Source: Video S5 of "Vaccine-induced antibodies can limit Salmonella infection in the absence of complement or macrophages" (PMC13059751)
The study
The authors immunize mice with outer membrane vesicles (OMV) from Salmonella Typhimurium (STm), challenge them with live bacteria, and examine how antibodies, complement and leukocytes act during infection, partly by intravital microscopy of spleen and liver.

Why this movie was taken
It is the non-immunized liver at an intermediate time point; a companion movie shows an OMV-immunized mouse. The mouse was infected i.p. with about 10^6 CFU of GFP-expressing STm for 6 hours, and the exposed liver was imaged under anaesthesia. Single panel. Blue = F4/80 (macrophage marker), red = Ly6G (neutrophil marker), both from injected antibodies; green = GFP-STm. The source of the diffuse green over the tissue is not stated. The printed clock runs from 0 to about 9 min 39 s over 50 frames (about 12 s apart); it appears to time the recording, not the infection. Scale bar 74.3 µm.

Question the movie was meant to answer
6 hours after infection of a non-immunized mouse, where are the bacteria in the liver relative to F4/80+ and Ly6G+ cells, and how do bacteria and cells behave over the recording?

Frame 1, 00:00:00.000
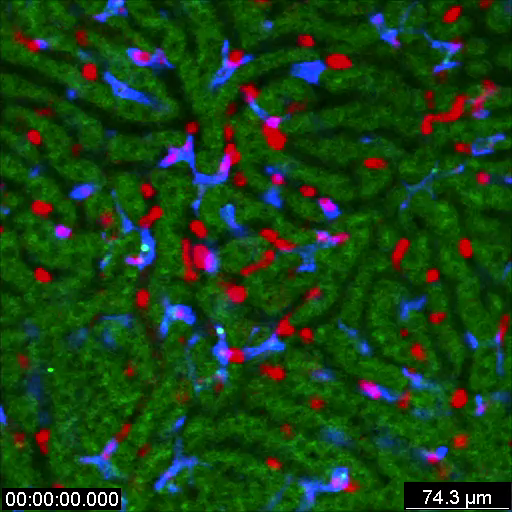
The liver is acting as a blood filter that has already recruited inflammatory cells. Plates of hepatocytes, probably visible through their own autofluorescence as in other intravital liver imaging [PMC7527534], are separated by dark sinusoids, the capillaries that carry blood past them. F4/80+ cells with branching processes lie along these channels, as expected of Kupffer cells, the resident macrophages that normally catch circulating bacteria [PMC7527534]. Bacteria given i.p. can reach them through the blood. Without vaccine-induced antibody, capture would have to rely mainly on complement, natural antibody and direct receptors.

Six hours in, about 60 Ly6G+ bodies, presumably neutrophils, occupy the field; the study's non-immunized liver movie shows a single one at the start of an i.v. infection. Some are rounded and others are elongated along sinusoids, consistent with adhesion or crawling. Many touch or overlap F4/80+ cells; this could be contact, stacking in depth or uptake of neutrophils.

Distinct spots in the GFP-STm channel are few. Three of the brightest coincide with F4/80+ cells, and the one near the lower edge has a neutrophil against the same macrophage; a fainter spot lies on a slender F4/80+ cell. They may be captured bacteria, but in the study's i.v. liver movies F4/80+ cells carry similar spots at time zero, before injected bacteria are seen arriving, so macrophage autofluorescence is a real alternative. Another sharp spot lies apart from both markers; one of those movies has a similar dot at time zero. GFP alone would not show whether any bacterium is alive.

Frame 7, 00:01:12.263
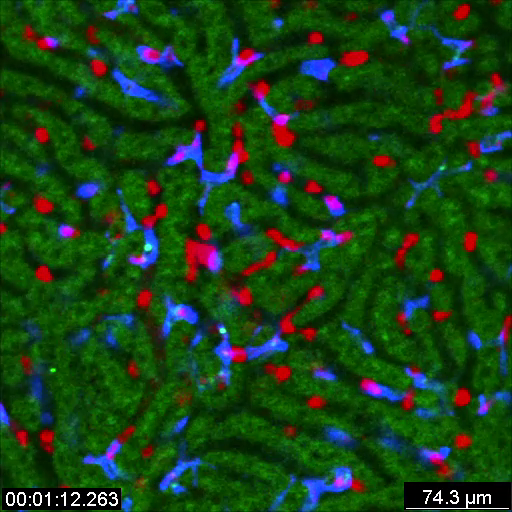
The neutrophils are mostly holding their positions in the sinusoids and changing shape there, rather than streaming past. After allowing for a few micrometres of tissue drift, most keep the same F4/80+ neighbours for over a minute, which favours firm adhesion over transit in the blood. A few are active. At the right, one stretches and crawls about 25 µm in under a minute until it lies against an F4/80+ cell that had no neutrophil at its tip, its signal shrinking as part of it probably passes out of focus. In the central cluster, Ly6G+ cells close the gap between them; a touching pair nearby separates slightly; and at the left, Ly6G signal begins to extend out from an F4/80+ cell it had overlapped. One neutrophil near the lower edge disappears, having left or dropped out of focus.

The Kupffer cells keep their branched shapes, and the GFP-channel spots stay with the same macrophages. That fits stable capture but equally fits granules of the macrophage's own, so it does not show internalization or killing. The marker-free spot also stays put, so if it is a bacterium it is not free in flowing blood and is probably attached to endothelium or held by an unlabelled cell. No neutrophil visibly converges on it.

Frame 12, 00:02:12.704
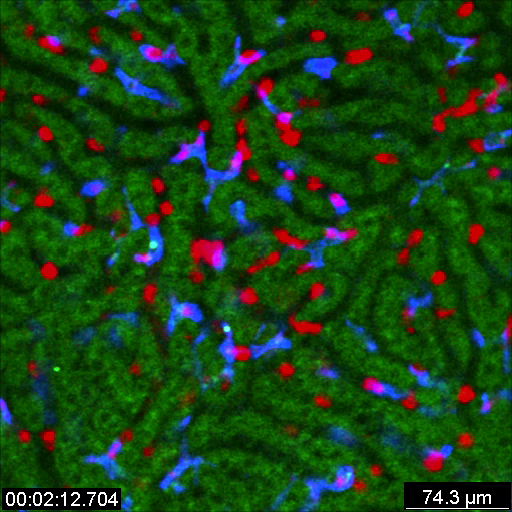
The neutrophils are now breaking and remaking contacts within the sinusoids, so the pool mixes firmly held cells with cells that crawl or leave. In the central cluster, the uppermost neutrophil slides along its neighbours within about half a minute and then is no longer distinguishable; the lower extension rounds up into a separate body. A neutrophil shows briefly beside the F4/80+ cell above and is gone 12 s later, perhaps the departing cell or one passing in blood. Farther down, a thin Ly6G+ bridge between two bodies disappears, probably a trailing edge retracting, and one body joins its neighbour.

At the left, the neutrophil that almost wholly overlapped an F4/80+ cell has slid most of the way off it, with about a quarter of its area still over the macrophage. For that pair this favours contact or stacking over uptake.

The Kupffer cells keep their shapes, and the GFP-channel spots stay with them. The marker-free spot moves only with tissue drift and still draws no neutrophil, so the rearrangements are not visibly directed at these candidate bacteria.

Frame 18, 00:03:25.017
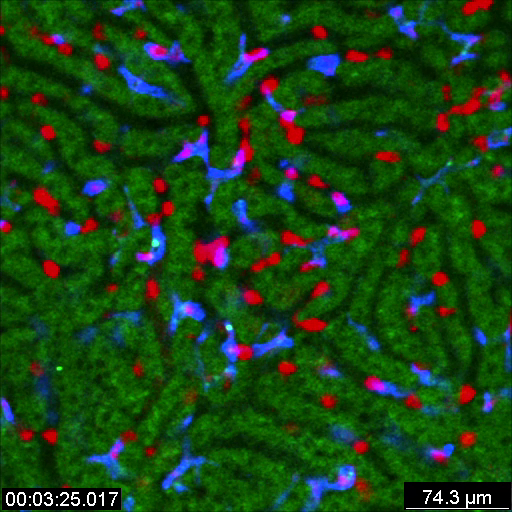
Neutrophils are trading places along the sinusoids while the GFP-channel spots stay put. Near the lower right, a large Ly6G+ body overlapping an F4/80+ cell splits within 12 s: one part stays on the macrophage and a neutrophil appears about 20 µm along the channel. Together they cover the same area as the original body, so one of two superimposed cells probably let go. It moves a further 6 µm and is gone by 02:49. In the same 12 s a second, smaller neutrophil shifts about 17 µm nearby and then halts beside a dim F4/80+ patch. Both steps are fast for crawling and suggest brief slipping or rolling.

At the upper left, another neutrophil slides off its F4/80+ neighbour. At the left, one arrives in a single scan and joins another to form an elongated body, while the neutrophil noted earlier now touches its macrophage only by its rear edge. In these cases, overlap was probably contact or stacking rather than engulfment.

Below the centre, one neutrophil draws out a thin strand toward another around a sinusoidal bend, probably a crawling cell's tail. An elongated body near the top resolves into two.

The Kupffer cells hold their shapes and their spots, including the fainter one on a slender cell. The marker-free spot remains fixed and unattended, so neutrophil motility shows no visible bias toward these candidate bacteria.

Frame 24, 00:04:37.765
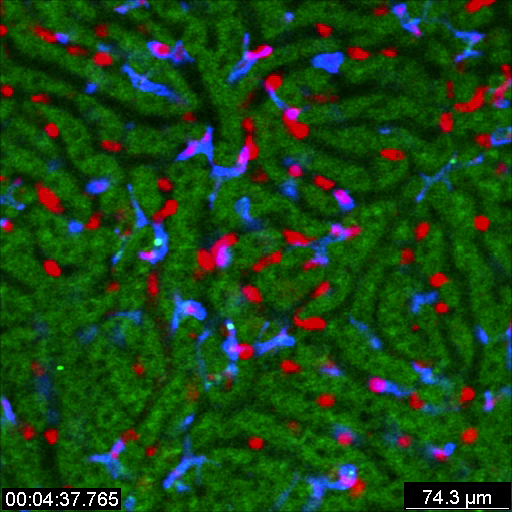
Individual neutrophils are crawling over and between macrophages while the GFP-channel spots stay where they are. In the central cluster, the merged Ly6G+ mass reshapes over about a minute into a rounded cell still touching an elongated one that arches around an F4/80+ cell, consistent with a neutrophil spreading over the macrophage's surface. Above it, a neutrophil at the tip of a branched Kupffer cell moves off along the sinusoid by roughly 10–15 µm, a pace that fits crawling, and dims as it probably slips out of focus. At the left, the neutrophil that had been leaving its macrophage finally clears it.

Near the lower right, a neutrophil emerges from beneath the F4/80+ cell that lost one earlier and moves along the same channel by nearly 30 µm in about 50 s. Nearby, the neutrophil that had halted beside a dim F4/80+ patch now overlaps it. An isolated neutrophil also appears near the lower edge.

Two neutrophils join next to the left spot-bearing macrophage but do not reach its spot. Around 03:49, however, Ly6G signal on and against the lower-edge spot-bearing macrophage roughly doubles and stays high, as another neutrophil arrives or an adherent one moves into focus. The spot itself does not move. The marker-free spot remains unattended, so local turnover gives one possible case of neutrophils gathering at a candidate bacterium and no general attraction.

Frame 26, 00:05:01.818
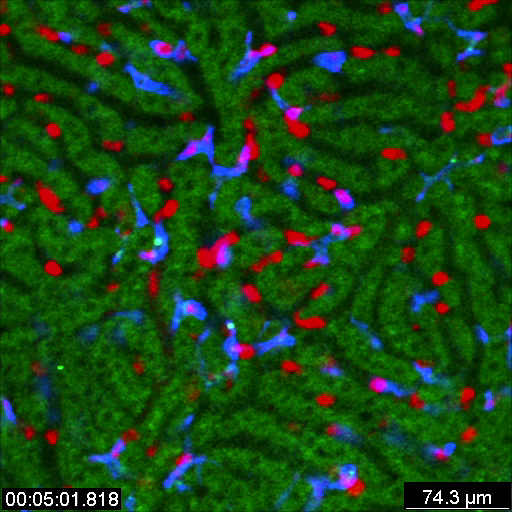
Neutrophils are now settling on and leaving Kupffer cells within seconds, so some of these contacts are brief. Near the lower edge, an isolated neutrophil vanishes just as a Ly6G+ body appears on a branched F4/80+ cell about 45 µm away, then shifts several micrometres along it in the next 12 s. Crawling is normally far too slow to cover that gap, so either the cell let go, travelled in blood and was caught again, or one neutrophil left as another arrived. The macrophage it reaches carries none of the bright GFP-channel spots.

Farther along, the neutrophil overlapping an F4/80+ patch slides to that patch's edge within 12 s and stops, while another recent arrival fades from its place. In the central cluster, the rounded and elongated neutrophils stay pressed together.

The macrophage-associated spots and the marker-free one stay put, and the lower-edge spot-bearing macrophage keeps its enlarged Ly6G signal. Neutrophil traffic therefore continues without any visible transfer of a spot.

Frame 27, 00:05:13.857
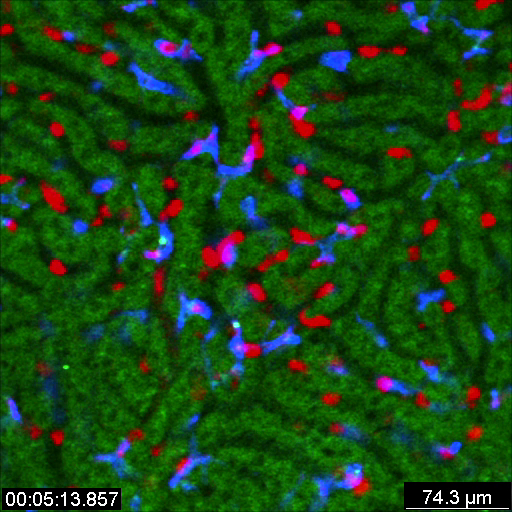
Over these 12 s the system is nearly at rest: neutrophils, Kupffer cells and GFP-channel spots shift together by about 4 µm, which is tissue motion, not migration. Relative to their macrophage neighbours, most neutrophils keep their places, as firmly adherent cells would. The rapid exchange seen just before therefore comes in bursts and involves a minority of cells.

The clearest exception is the neutrophil newly settled on the branched Kupffer cell near the lower edge. Its Ly6G signal lengthens and shifts a few micrometres further along the macrophage, so it is probably spreading or crawling rather than rolling past. At the left, the neutrophil that left its macrophage stretches into two lobes pointing along the sinusoid toward the next F4/80+ cell. Near the top, a thin Ly6G+ strand now links two neutrophils in the same sinusoid, perhaps a protrusion or trailing tail. The central cluster stays joined.

The bright spots keep their positions on their macrophages, and the marker-free spot moves only with the tissue, still without a neutrophil. There is no visible handover between cells.

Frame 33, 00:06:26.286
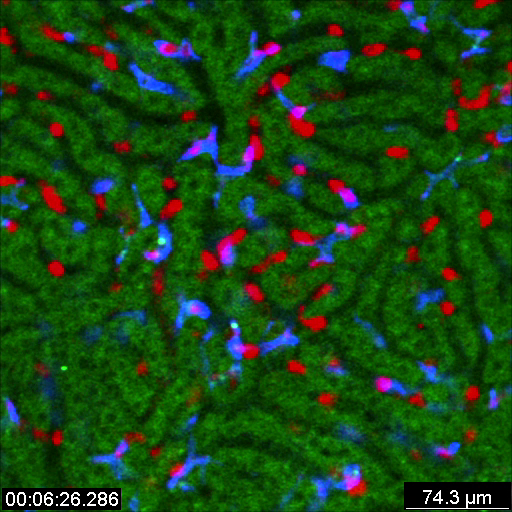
Neutrophils keep crawling in the sinusoids and swapping partners, without any spot moving between cells. Near the top, the linked pair's strand stretches and thins as the leading cell advances roughly 11 µm along the sinusoid, most of it within the last 24 s; the two bodies remain faintly joined. The strand therefore behaves like an extensible tail or tether. At the left, the neutrophil that left its macrophage crawls about 15 µm and pulls up just below the next, compact F4/80+ cell. At the upper left, another neutrophil closes up to its neighbour, and right of centre one comes up against an F4/80+ cell. The central cluster separates, so its cells were touching reversibly.

Near the lower edge, the neutrophil beside an F4/80+ patch disappears, detaching or leaving focus. A Ly6G+ body seen in only one scan in an upper-left sinusoid was probably carried past by blood.

The macrophages with bright GFP-channel spots retain neutrophils against them, but macrophages without visible spots do too, so contact alone does not indicate bacterial targeting. The marker-free spot remains anchored and unattended.

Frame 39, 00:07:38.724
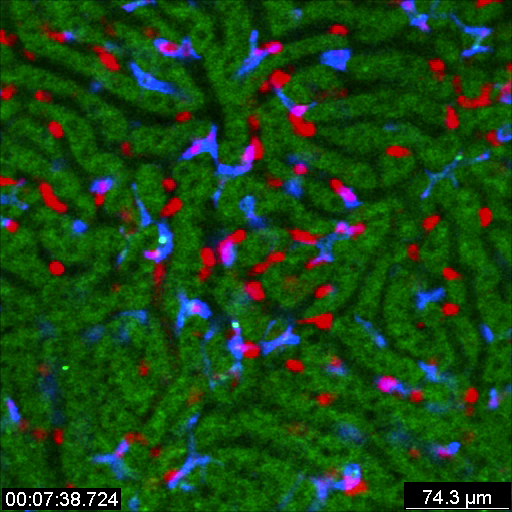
Two linked neutrophils now come together and make a quick jump along a sinusoid, showing that adhesion is reversible. At the upper right, the pair gives way within 12 s to one elongated body about as large as both cells together, so the rear cell probably closed on the front one along the strand. The body then shrinks to the size of one cell, which lies roughly 20 µm from the front cell's starting position by about 36 s and stays there. That is fast for crawling, so a brief slip or roll before readhesion is plausible; the second cell probably left, dropped out of focus or lies beneath the first.

Elsewhere change is slower. At the left, the neutrophil just below a compact F4/80+ cell now overlaps it, so over several minutes one neutrophil has passed from one macrophage to the next. The one on the lower branched Kupffer cell shifts to its edge. Below the centre, a curved strand gives way to a teardrop shape, supporting a flexible tail.

Ly6G signal draws closer to the lower end of the left spot-bearing macrophage, but not to its GFP-channel spot. The macrophage-associated spots and the marker-free one remain anchored.

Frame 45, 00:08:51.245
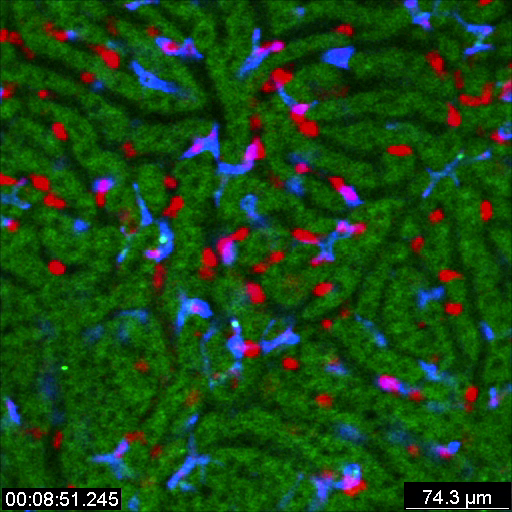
Neutrophil adhesion keeps turning over, and one neutrophil goes from anchored to travelling. At the upper left, the cell that had left the tip of a branched Kupffer cell creeps only 2–3 µm per scan until 08:27, then covers about 37 and 33 µm in the next two 12 s intervals along the same sinusoid, keeping its size. At roughly 3 µm/s this is far faster than its earlier crawl, so it has probably begun to slip or roll.

The teardrop-shaped neutrophil below the centre breaks into lobes about 24 s into the interval. By the next scan only a small rounded Ly6G+ body and a fainter patch remain where those lobes lay. Most of the cell probably detached or left the plane; the remnants could be its own trailing parts or cells it had been covering. The neutrophil at the edge of the lower branched Kupffer cell is also lost early on, leaving the macrophage's shape unchanged.

Other neutrophils rearrange locally. At the left, an elongated body resolves into two cells, and beside the central cluster a paired body thins and parts. Below the left spot-bearing macrophage, a faint trailing Ly6G streak fades while the neutrophil ahead of it stays.

The macrophage-associated GFP-channel spots remain in place and the marker-free spot is still unattended, so these departures are not visibly linked to candidate bacteria.

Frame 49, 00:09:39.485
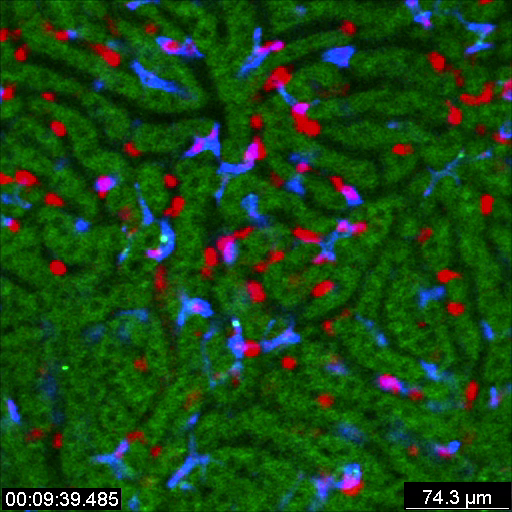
Neutrophils keep slipping, crawling and resettling in the sinusoids to the end of the recording, while the GFP-channel spots remain fixed. At the upper left, the travelling neutrophil makes two more steps of about 22 and 24 µm along its sinusoid, then slows to a few micrometres per scan on reaching a dimmer Ly6G+ body and stays there. Its regular steps along one channel since leaving its anchor favour a single cell slipping or rolling and then readhering, over an exchange of cells.

Slower movement fits crawling: at the left, a neutrophil advances 10 µm or more across an F4/80+ process until it meets another neutrophil in the last scans. Nearby, the neutrophil hanging below a compact Kupffer cell draws up over it, perhaps by retracting its tail; this is the same cell that earlier overlapped another macrophage and crawled away.

The macrophage-associated spots and the marker-free one never visibly change hosts. The neutrophils against the lower-edge spot-bearing macrophage stay there; no neutrophil approaches the marker-free spot. Over nearly 10 min the candidate bacteria are therefore mostly on F4/80+ cells and stationary, amid motile neutrophils; their identity and survival remain unconfirmed.

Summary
Six hours after infection of this non-immunized mouse, the liver combines stationary macrophages with a motile neutrophil population. F4/80+ cells, presumably mostly Kupffer cells, keep their branched shapes and places along the sinusoids for the whole recording, allowing for tissue drift. Three bright GFP-channel spots and a fainter one stay on the same F4/80+ cells from 00:00 to 09:39, and a sharp spot apart from both markers also stays fixed. They are the candidate bacteria.

About 60–67 Ly6G+ neutrophils occupy the field throughout, so cells exchange without net accumulation. Many adhere for minutes, while others change shape, crawl or swap partners. One overlaps a macrophage at 00:00, separates between 03:25 and 04:37, and covers a second macrophage about 30 µm away by 09:39. Another leaves its anchorage at 08:27 and travels about 115 µm along one sinusoid in 48 s before slowing. Steps of about 20 µm near 02:24 and 07:00 also suggest brief slipping and readhesion. No spot changes host. Neutrophil signal against one spot-bearing macrophage, near the lower edge, roughly doubles around 03:49; the other spots attract none visibly.

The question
The movie answers this partly. The few distinct spots are mostly on F4/80+ cells; none is clearly carried by a neutrophil, and one lies apart from both markers. The frames at 00:00, 03:25, 05:01, 07:38 and 09:39 show the spots fixed relative to their surroundings while neutrophils rearrange. Neutrophils sit against the macrophages bearing bright spots, but also against macrophages without them, so contact does not indicate targeting.

Whether the spots are bacteria is not settled. In the study's i.v. liver movies, F4/80+ cells carry stable spots of similar size and brightness at time zero, before injected bacteria are seen arriving, and one of those movies also has a sharp isolated dot. A single plane cannot separate attachment from uptake, and GFP does not report killing. Dim bacteria may be hidden by the diffuse tissue signal. One field cannot show what vaccination or infection changed.

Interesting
1. Some F4/80+ cells contain Ly6G signal throughout, including the left spot-bearing macrophage, about 7 µm from its spot, and another just below it. This could be engulfed neutrophil material, antibody uptake or stacking in depth. At least one complete overlap elsewhere proved reversible, as the neutrophil crawled off. I have high confidence in the persistence and low confidence in the cause. Z-stacks, isotype-control antibody and transferred neutrophils carrying a pH-sensitive dye would separate these.

2. The marker-free spot is fixed for nearly 10 min without a neutrophil approaching. It may be a bacterium held by endothelium, a hepatocyte or an unlabelled phagocyte, or tissue autofluorescence. I am confident it is stationary but unsure what it is. Spectral imaging against an uninfected liver would test its identity, and CD31, CD11b and Ly6C labelling with z-stacks its host.

3. Neutrophils seem to alternate between firm adhesion and sudden displacement. This could let them survey sinusoids with local stops. Replacement by another cell at 12 s sampling could mimic single jumps, but is less likely for the five-scan track at 08:27–09:15. My confidence is moderate. Sub-second imaging of sparsely labelled neutrophils, with integrin or CD44 blockade, would test it.

